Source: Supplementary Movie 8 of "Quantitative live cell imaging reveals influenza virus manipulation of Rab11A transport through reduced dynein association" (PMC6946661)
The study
The authors use dual-view light-sheet microscopy (diSPIM) to film and track fluorescent puncta in 3D in living A549 human lung epithelial cells, and test how cytoskeletal drugs and virus infection affect their motion.

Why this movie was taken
It is the actin-depolymerised condition of a drug series (DMSO, nocodazole, latrunculin A). A cell infected with H1N1pdm PA::GFP (MOI 1) received latrunculin A (1 µM) at 4 h post infection and was imaged at 16 h, at 37 °C. White/grey is GFP-tagged PA, a viral polymerase subunit used as a surrogate for viral ribonucleoproteins (vRNP). The white rectangle marks the coverslip plane. In the tracked part, the blue surface is the nucleus and coloured lines are tracks longer than 2 µm; the colour code is not stated for this movie (in Movie 1 blue is early, red late). Volumes about 0.7 s apart; printed clock 0 to 417.663 s; whether it restarts between parts is unsure. Scale bar 3 µm.

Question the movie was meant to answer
How do PA::GFP puncta behave in an infected cell treated to depolymerise actin?

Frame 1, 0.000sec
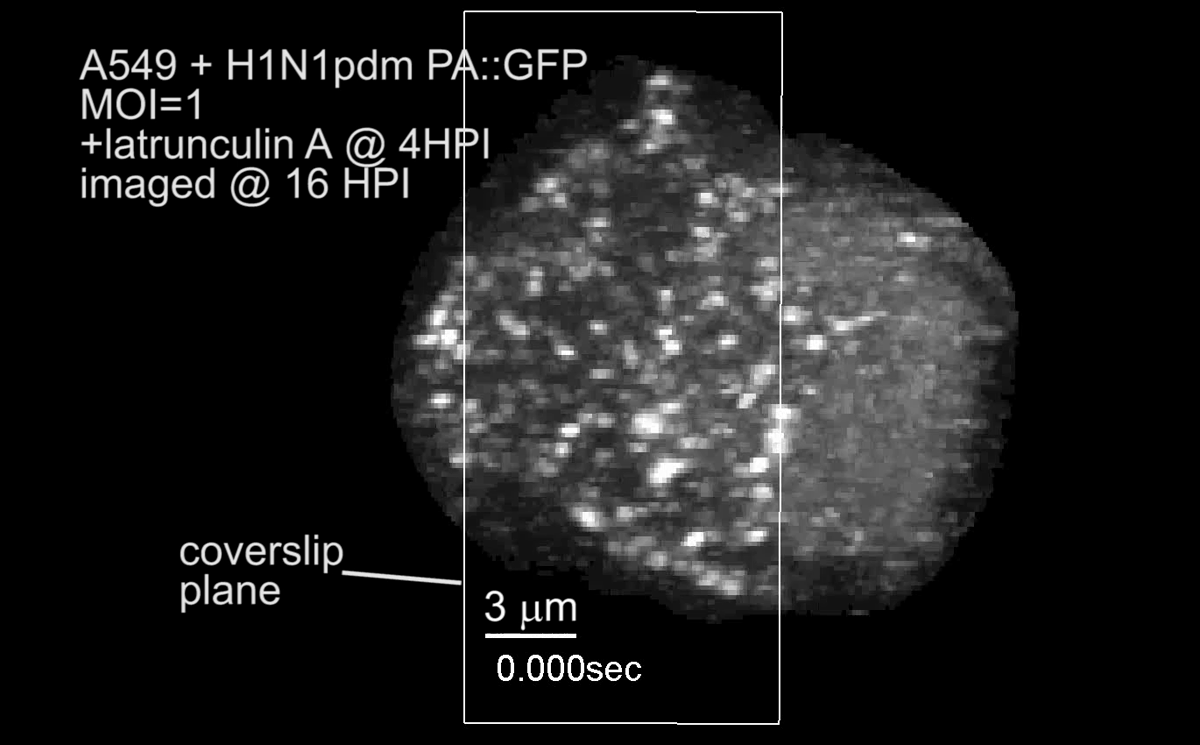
This is a human lung epithelial cell late in influenza infection, when the nucleus makes new viral genomes and the cytoplasm carries them toward the surface. PA, with PB1 and PB2, forms the polymerase bound to each of the eight genome segments. From other work, newly made vRNPs leave the nucleus by CRM1-dependent export, then associate through PB2 with Rab11A-bearing membranes (PMC8906434). Microtubule motors can carry these membranes over long distances, while actin and myosin V may support shorter moves or tethering near the cortex (PMC2533098). Latrunculin A sequesters actin monomers, so filaments are lost as they turn over. The experiment asks what motion remains without them, presumably along microtubules, which this drug does not directly target.

At this moment the cell has already exported much PA: discrete puncta of varied size and brightness fill the cytoplasm, so 12 h in the drug has not prevented export or spread. The larger ones probably hold several vRNPs or clustered vesicles. The smooth, diffuse signal filling one side is probably the nucleus, where PA is imported and works. The cell is compact and rounded, with this nucleus pushed to one pole and most puncta in the opposite half, whereas in the study's DMSO-treated infected cell cytoplasm surrounds the nucleus. That layout fits a weakened actin cortex, though no actin marker confirms it. Many puncta look elongated along one common axis, which points to imaging resolution rather than tubular carriers.

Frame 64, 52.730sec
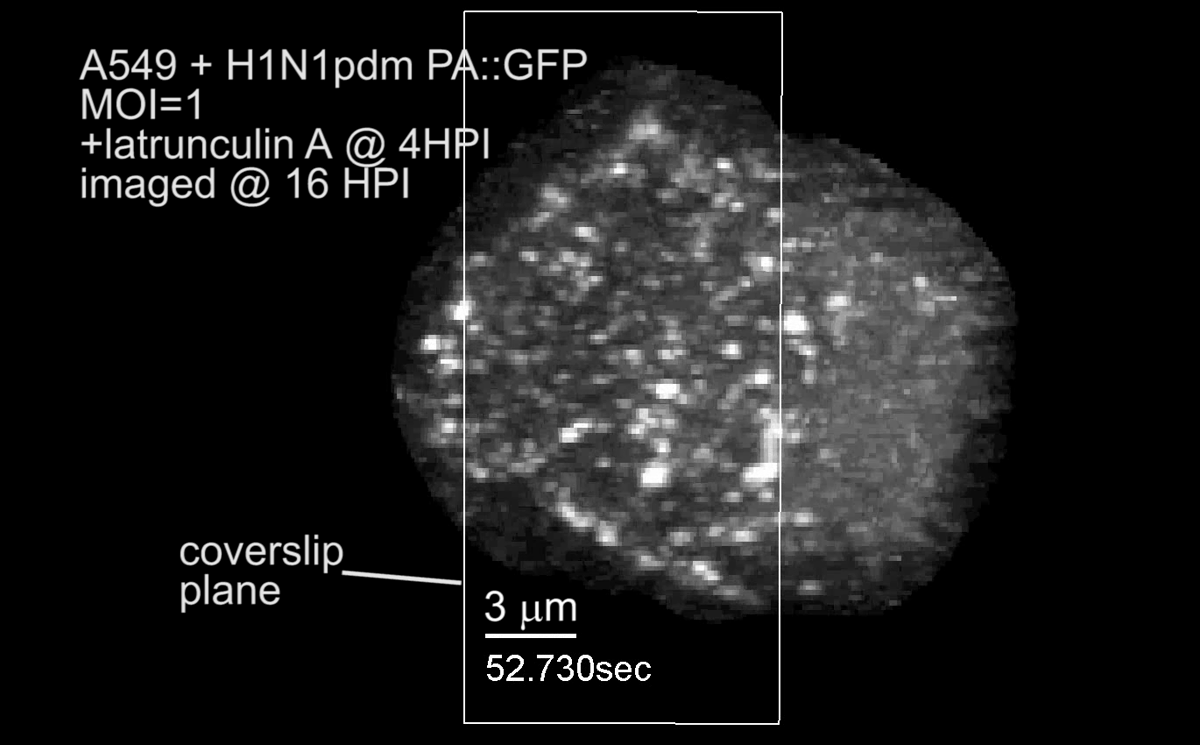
The carriers stay mobile with actin filaments presumably depleted, but not all to the same degree. Over about 50 s the small PA::GFP puncta rearrange throughout the cytoplasm, while the brightest body in the lower cytoplasm shifts by only a fraction of a micrometre. Small vRNP-bearing vesicles are probably hopping on and off microtubule motors or diffusing. Larger clusters may be held by opposing motors, by membrane contacts or simply by drag in a crowded cytoplasm. Directed runs of single puncta are not yet shown, because neighbours lie too close to follow by eye.

A bright group bordering the presumed nucleus repeatedly changes shape. By about 13 s it forms a beaded line about 4 µm long, it then breaks into separate bodies, and by 53 s its upper part is a joined mass about 2 µm long. This could be vesicles gathering and separating along one path, though overlap in depth could mimic it. Puncta also line up along the lower cell margin, perhaps on microtubules bending beneath the membrane. The cell outline and diffuse nuclear signal barely change, so this reshuffling is not explained by the whole cell shifting.

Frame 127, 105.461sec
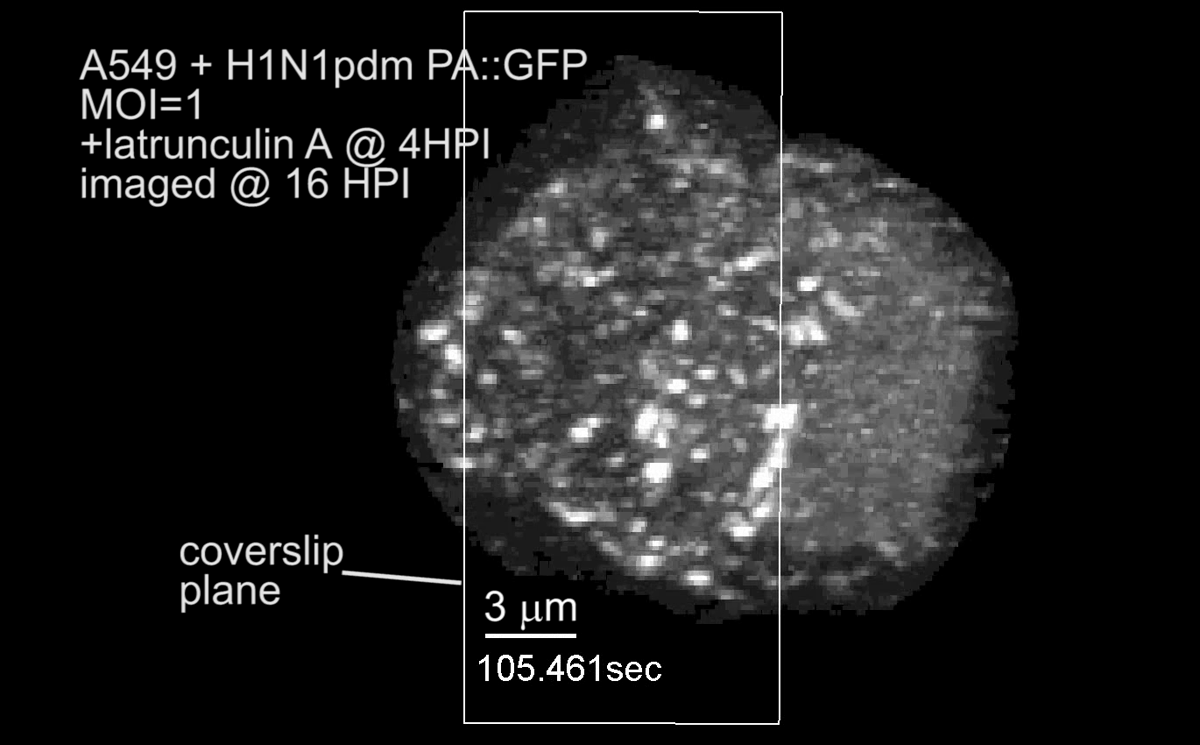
The infected cell keeps some vRNP-bearing material at persistent sites while the smaller carriers around it go on reshuffling. The mass beside the presumed nucleus stays in place but is remodelled: it joins into a curved band, thins in the middle with bright material at each end, then reconnects as a strand about 4 µm long. That is the length and place of the line it formed near the start, so this is a return rather than a new extension. Its persistence makes chance overlap in depth a weaker explanation. Rab11A vesicles may be strung along a microtubule skirting the nucleus and moved apart and together by opposing motors, or a single tubular membrane may be filling and emptying; PA::GFP alone cannot separate these.

The brightest body in the lower cytoplasm again barely travels, though it looks slightly dimmer by the end, while the cluster next to it brightens. Material may have passed between them, but no transfer is resolved, and a turn in depth could look similar. Puncta along the lower margin also regroup without leaving it, so actin loss has probably not abolished every form of local retention.

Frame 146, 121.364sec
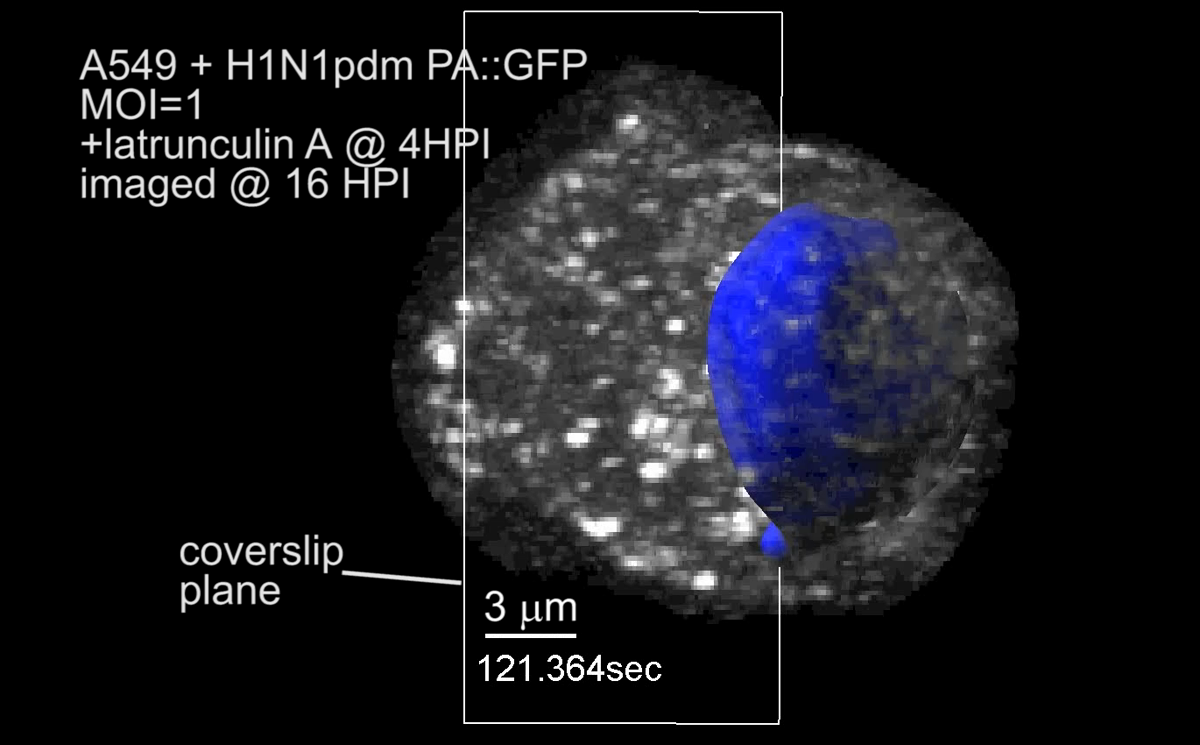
The strand of vRNP-bearing material keeps its length of about 4 µm for at least another 13 s, breaking into beads and rejoining without lengthening further. That fits several vesicles held along one track, probably a microtubule, better than a single tubule being steadily pulled out, though a beaded tubule remains possible. The reconstructed nucleus then covers most of the strand, leaving only its lower end visible, so its disappearance is display, not dispersal.

The nuclear surface supports reading the large diffuse PA::GFP pool as nuclear, but it reaches farther into the puncta-rich side than that pool suggested. The strand and the cluster above it therefore probably lie against or behind the nucleus in this view, rather than simply beside it.

At the cell edge farthest from the nucleus, separate puncta gather into one brighter body. Carriers may be clustering where microtubules end, or overlapping in depth. No tracks are drawn yet, so directed transport remains unproven.

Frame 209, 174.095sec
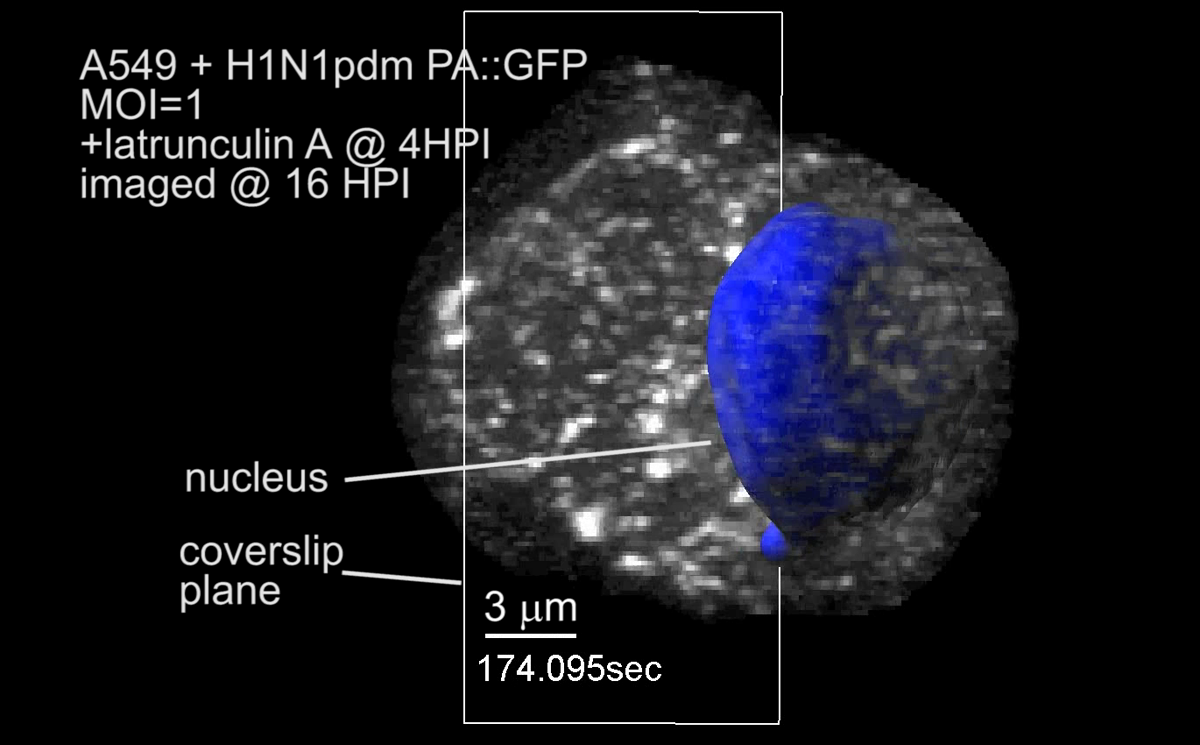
The infected cell keeps vRNP-bearing material at the same few sites, but the material there is continually rearranged. At the edge farthest from the nucleus, the recently gathered body does not stay compact: it stretches along the margin, dims and spreads, brightens again, and ends as a strand about 2 µm long. That weakens the idea of steady accumulation at microtubule ends and suggests reversible clustering, though movement in depth could contribute. On the lower margin, an elongated body breaks into pieces by about 139 s, then a compact one occupies nearly the same place from 147 s onward.

Beside the nucleus, the cluster loosens into an oblique band, while the bright body below it hardly moves. Along the upper margin, PA::GFP forms a thin line about 3 µm long, fades, and lines up there again. Recurrence along one path fits carriers using a persistent track, probably a microtubule, or a tubule moving in and out of view. With actin presumably depleted, both retention and remodelling persist, but directed runs are still not demonstrated.

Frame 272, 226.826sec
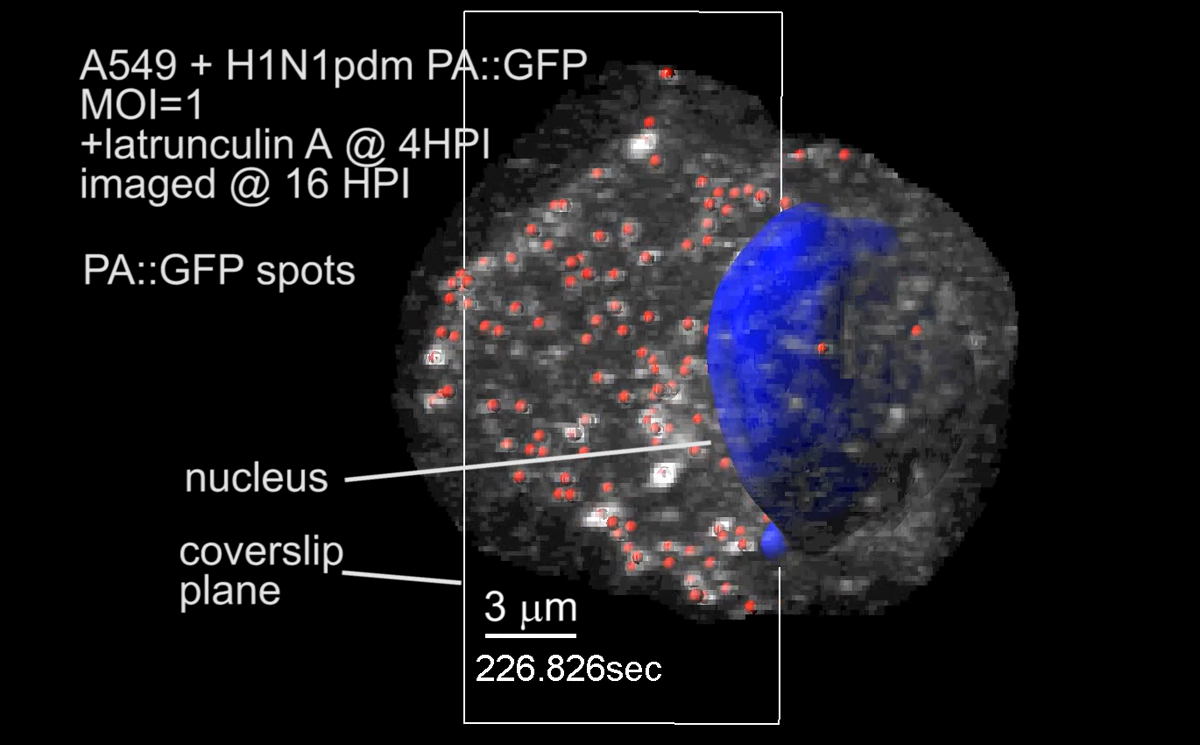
The infected cell's vRNP-bearing material is spread over many separate carriers as well as the few large bodies followed so far. Spot detection, switched on late in this interval, marks roughly a hundred PA::GFP puncta, mostly in the cytoplasm from the nuclear border to the cell edge. Few lie over the nuclear pool, and those may be in cytoplasm above or below it. The markers give position, not vRNP number, and no paths yet.

The bright body beside the nucleus again holds its place for over 50 s, while the cluster just above it stretches, splits in two and ends as several puncta. The strand at the far edge also breaks into beads, briefly gathers, then separates, supporting reversible clustering of vesicles over a single stable tubule. On the upper margin, the line fades and returns, and a compact body ends near its tip; carriers may have gathered there, but no arrival is resolved. Such retention without intact actin probably reflects microtubule or membrane tethering, or crowding.

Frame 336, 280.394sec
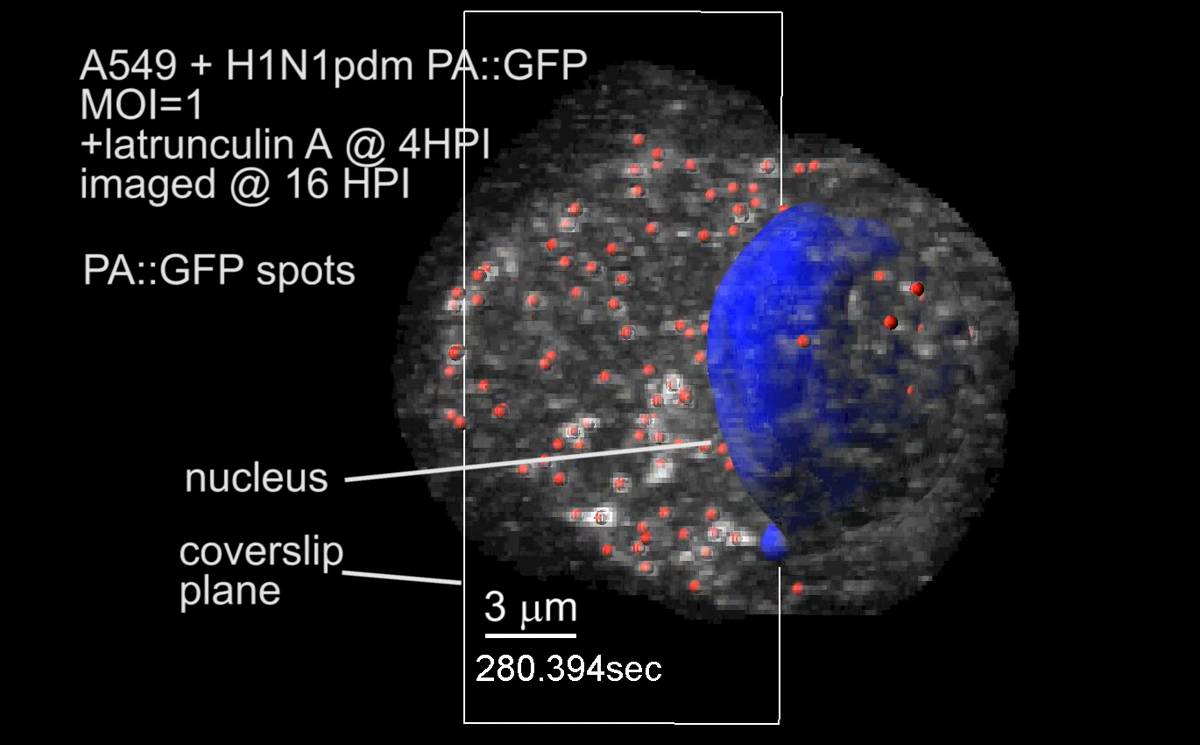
Peripheral collections of vRNP-bearing material come apart while those near the nucleus persist, so retention differs between sites. The compact body on the upper margin elongates by 236 s and fades into scattered puncta by about 254 s. The far-edge body fluctuates, then gives way to separate, dimmer puncta after about 254 s. Vesicles may be losing contact with one another or leaving along microtubules, though movement in depth could contribute and no departures are resolved.

Beside the nucleus, the bright body holds its place but becomes oblique and looks dimmer by the end; the cluster above it remodels from scattered puncta into a band and then a more compact group. This reservoir may be Rab11A membrane near the microtubule-organizing centre, but neither is labelled. Between roughly 90 and 125 spots are marked from volume to volume with no steady decline, so the cell keeps its stock of carriers while their grouping changes; the lower count in the last volume is within that scatter. Without linked tracks, directed runs remain undemonstrated.

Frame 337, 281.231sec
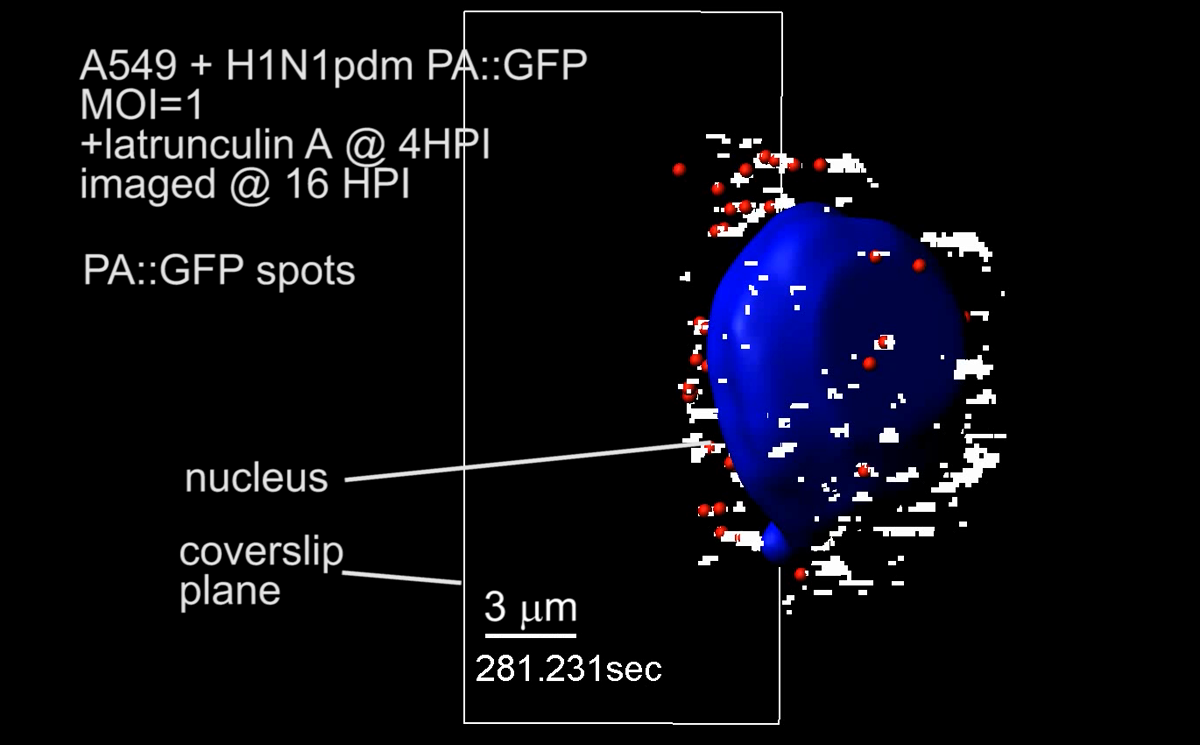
The infected cell has not lost its cytoplasmic vRNPs: less than a second separates these frames, far too short to clear about ninety puncta. The display now appears to keep only PA::GFP signal close to the nucleus and to render it in harsh contrast, so brightness no longer indicates how much vRNP a body holds.

What remains is a perinuclear set of about thirty spots, most within about 1 µm of the nuclear edge in this view. About half lie within 0.3 µm of a spot marked a moment ago, against roughly one in ten by chance, so these are largely the same carriers, hardly moved; so short an interval cannot test longer retention. Vesicles here may be where newly exported vRNPs first meet Rab11A membrane, but export itself is not seen.

With the covering signal removed, the nucleus is a rounded body about 8.5 by 12 µm with a tapered end. About six spots appear in front of its surface, consistent with the earlier suggestion that these lie in overlying cytoplasm. No tracks are drawn yet.

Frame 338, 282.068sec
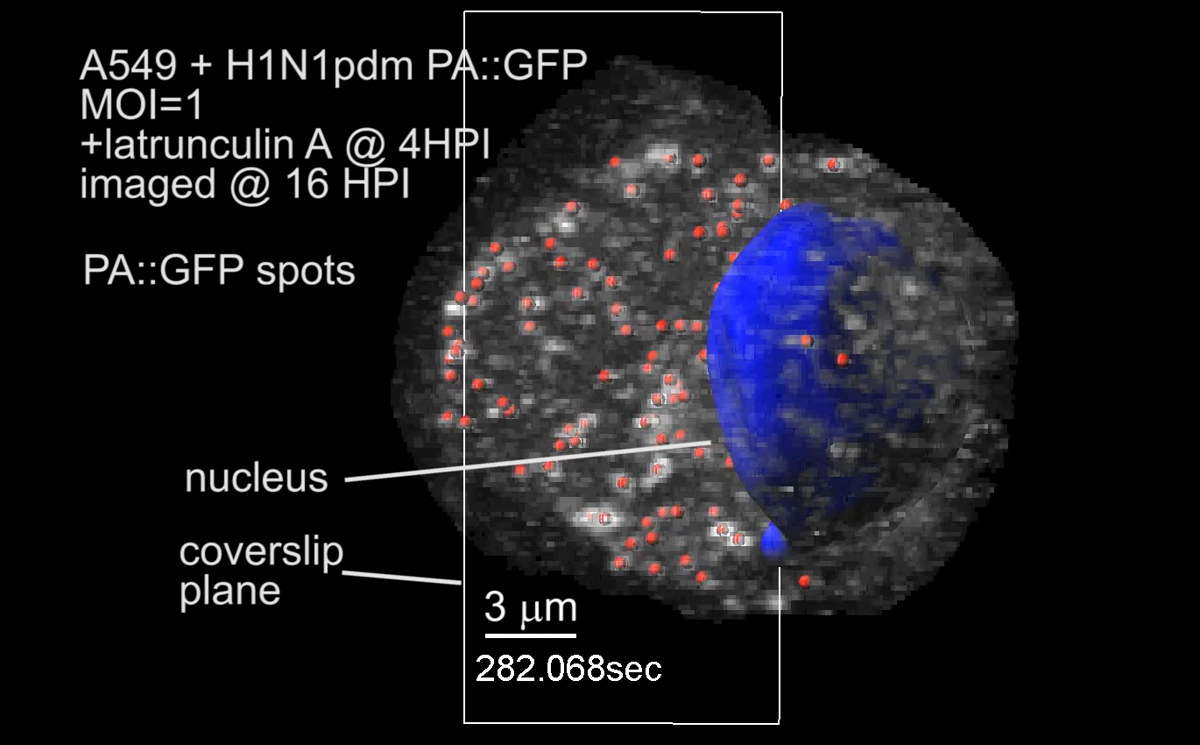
The infected cell still carries vRNP-bearing puncta throughout its cytoplasm: less than a second later, roughly eighty PA::GFP spots are marked from the nuclear border to the periphery, too many and too far out to have been newly transported there. The earlier perinuclear-only view is therefore best read as a one-volume display or detection fault, not a selected population, and its support for spots overlying the nucleus weakens, since only about two now lie in front of it.

A few spots near the tapered end of the nucleus recur at nearly the same places, consistent with carriers that barely move in 0.8 s. At the far side, puncta form a loose arc about 1.5–2 µm inside the faint cell edge. They may stop where microtubules curve or end, with few carriers entering the outer rim, although a tilted view of a rounded cell could also produce this gap. No tracks are drawn, so direction and speed remain untested.

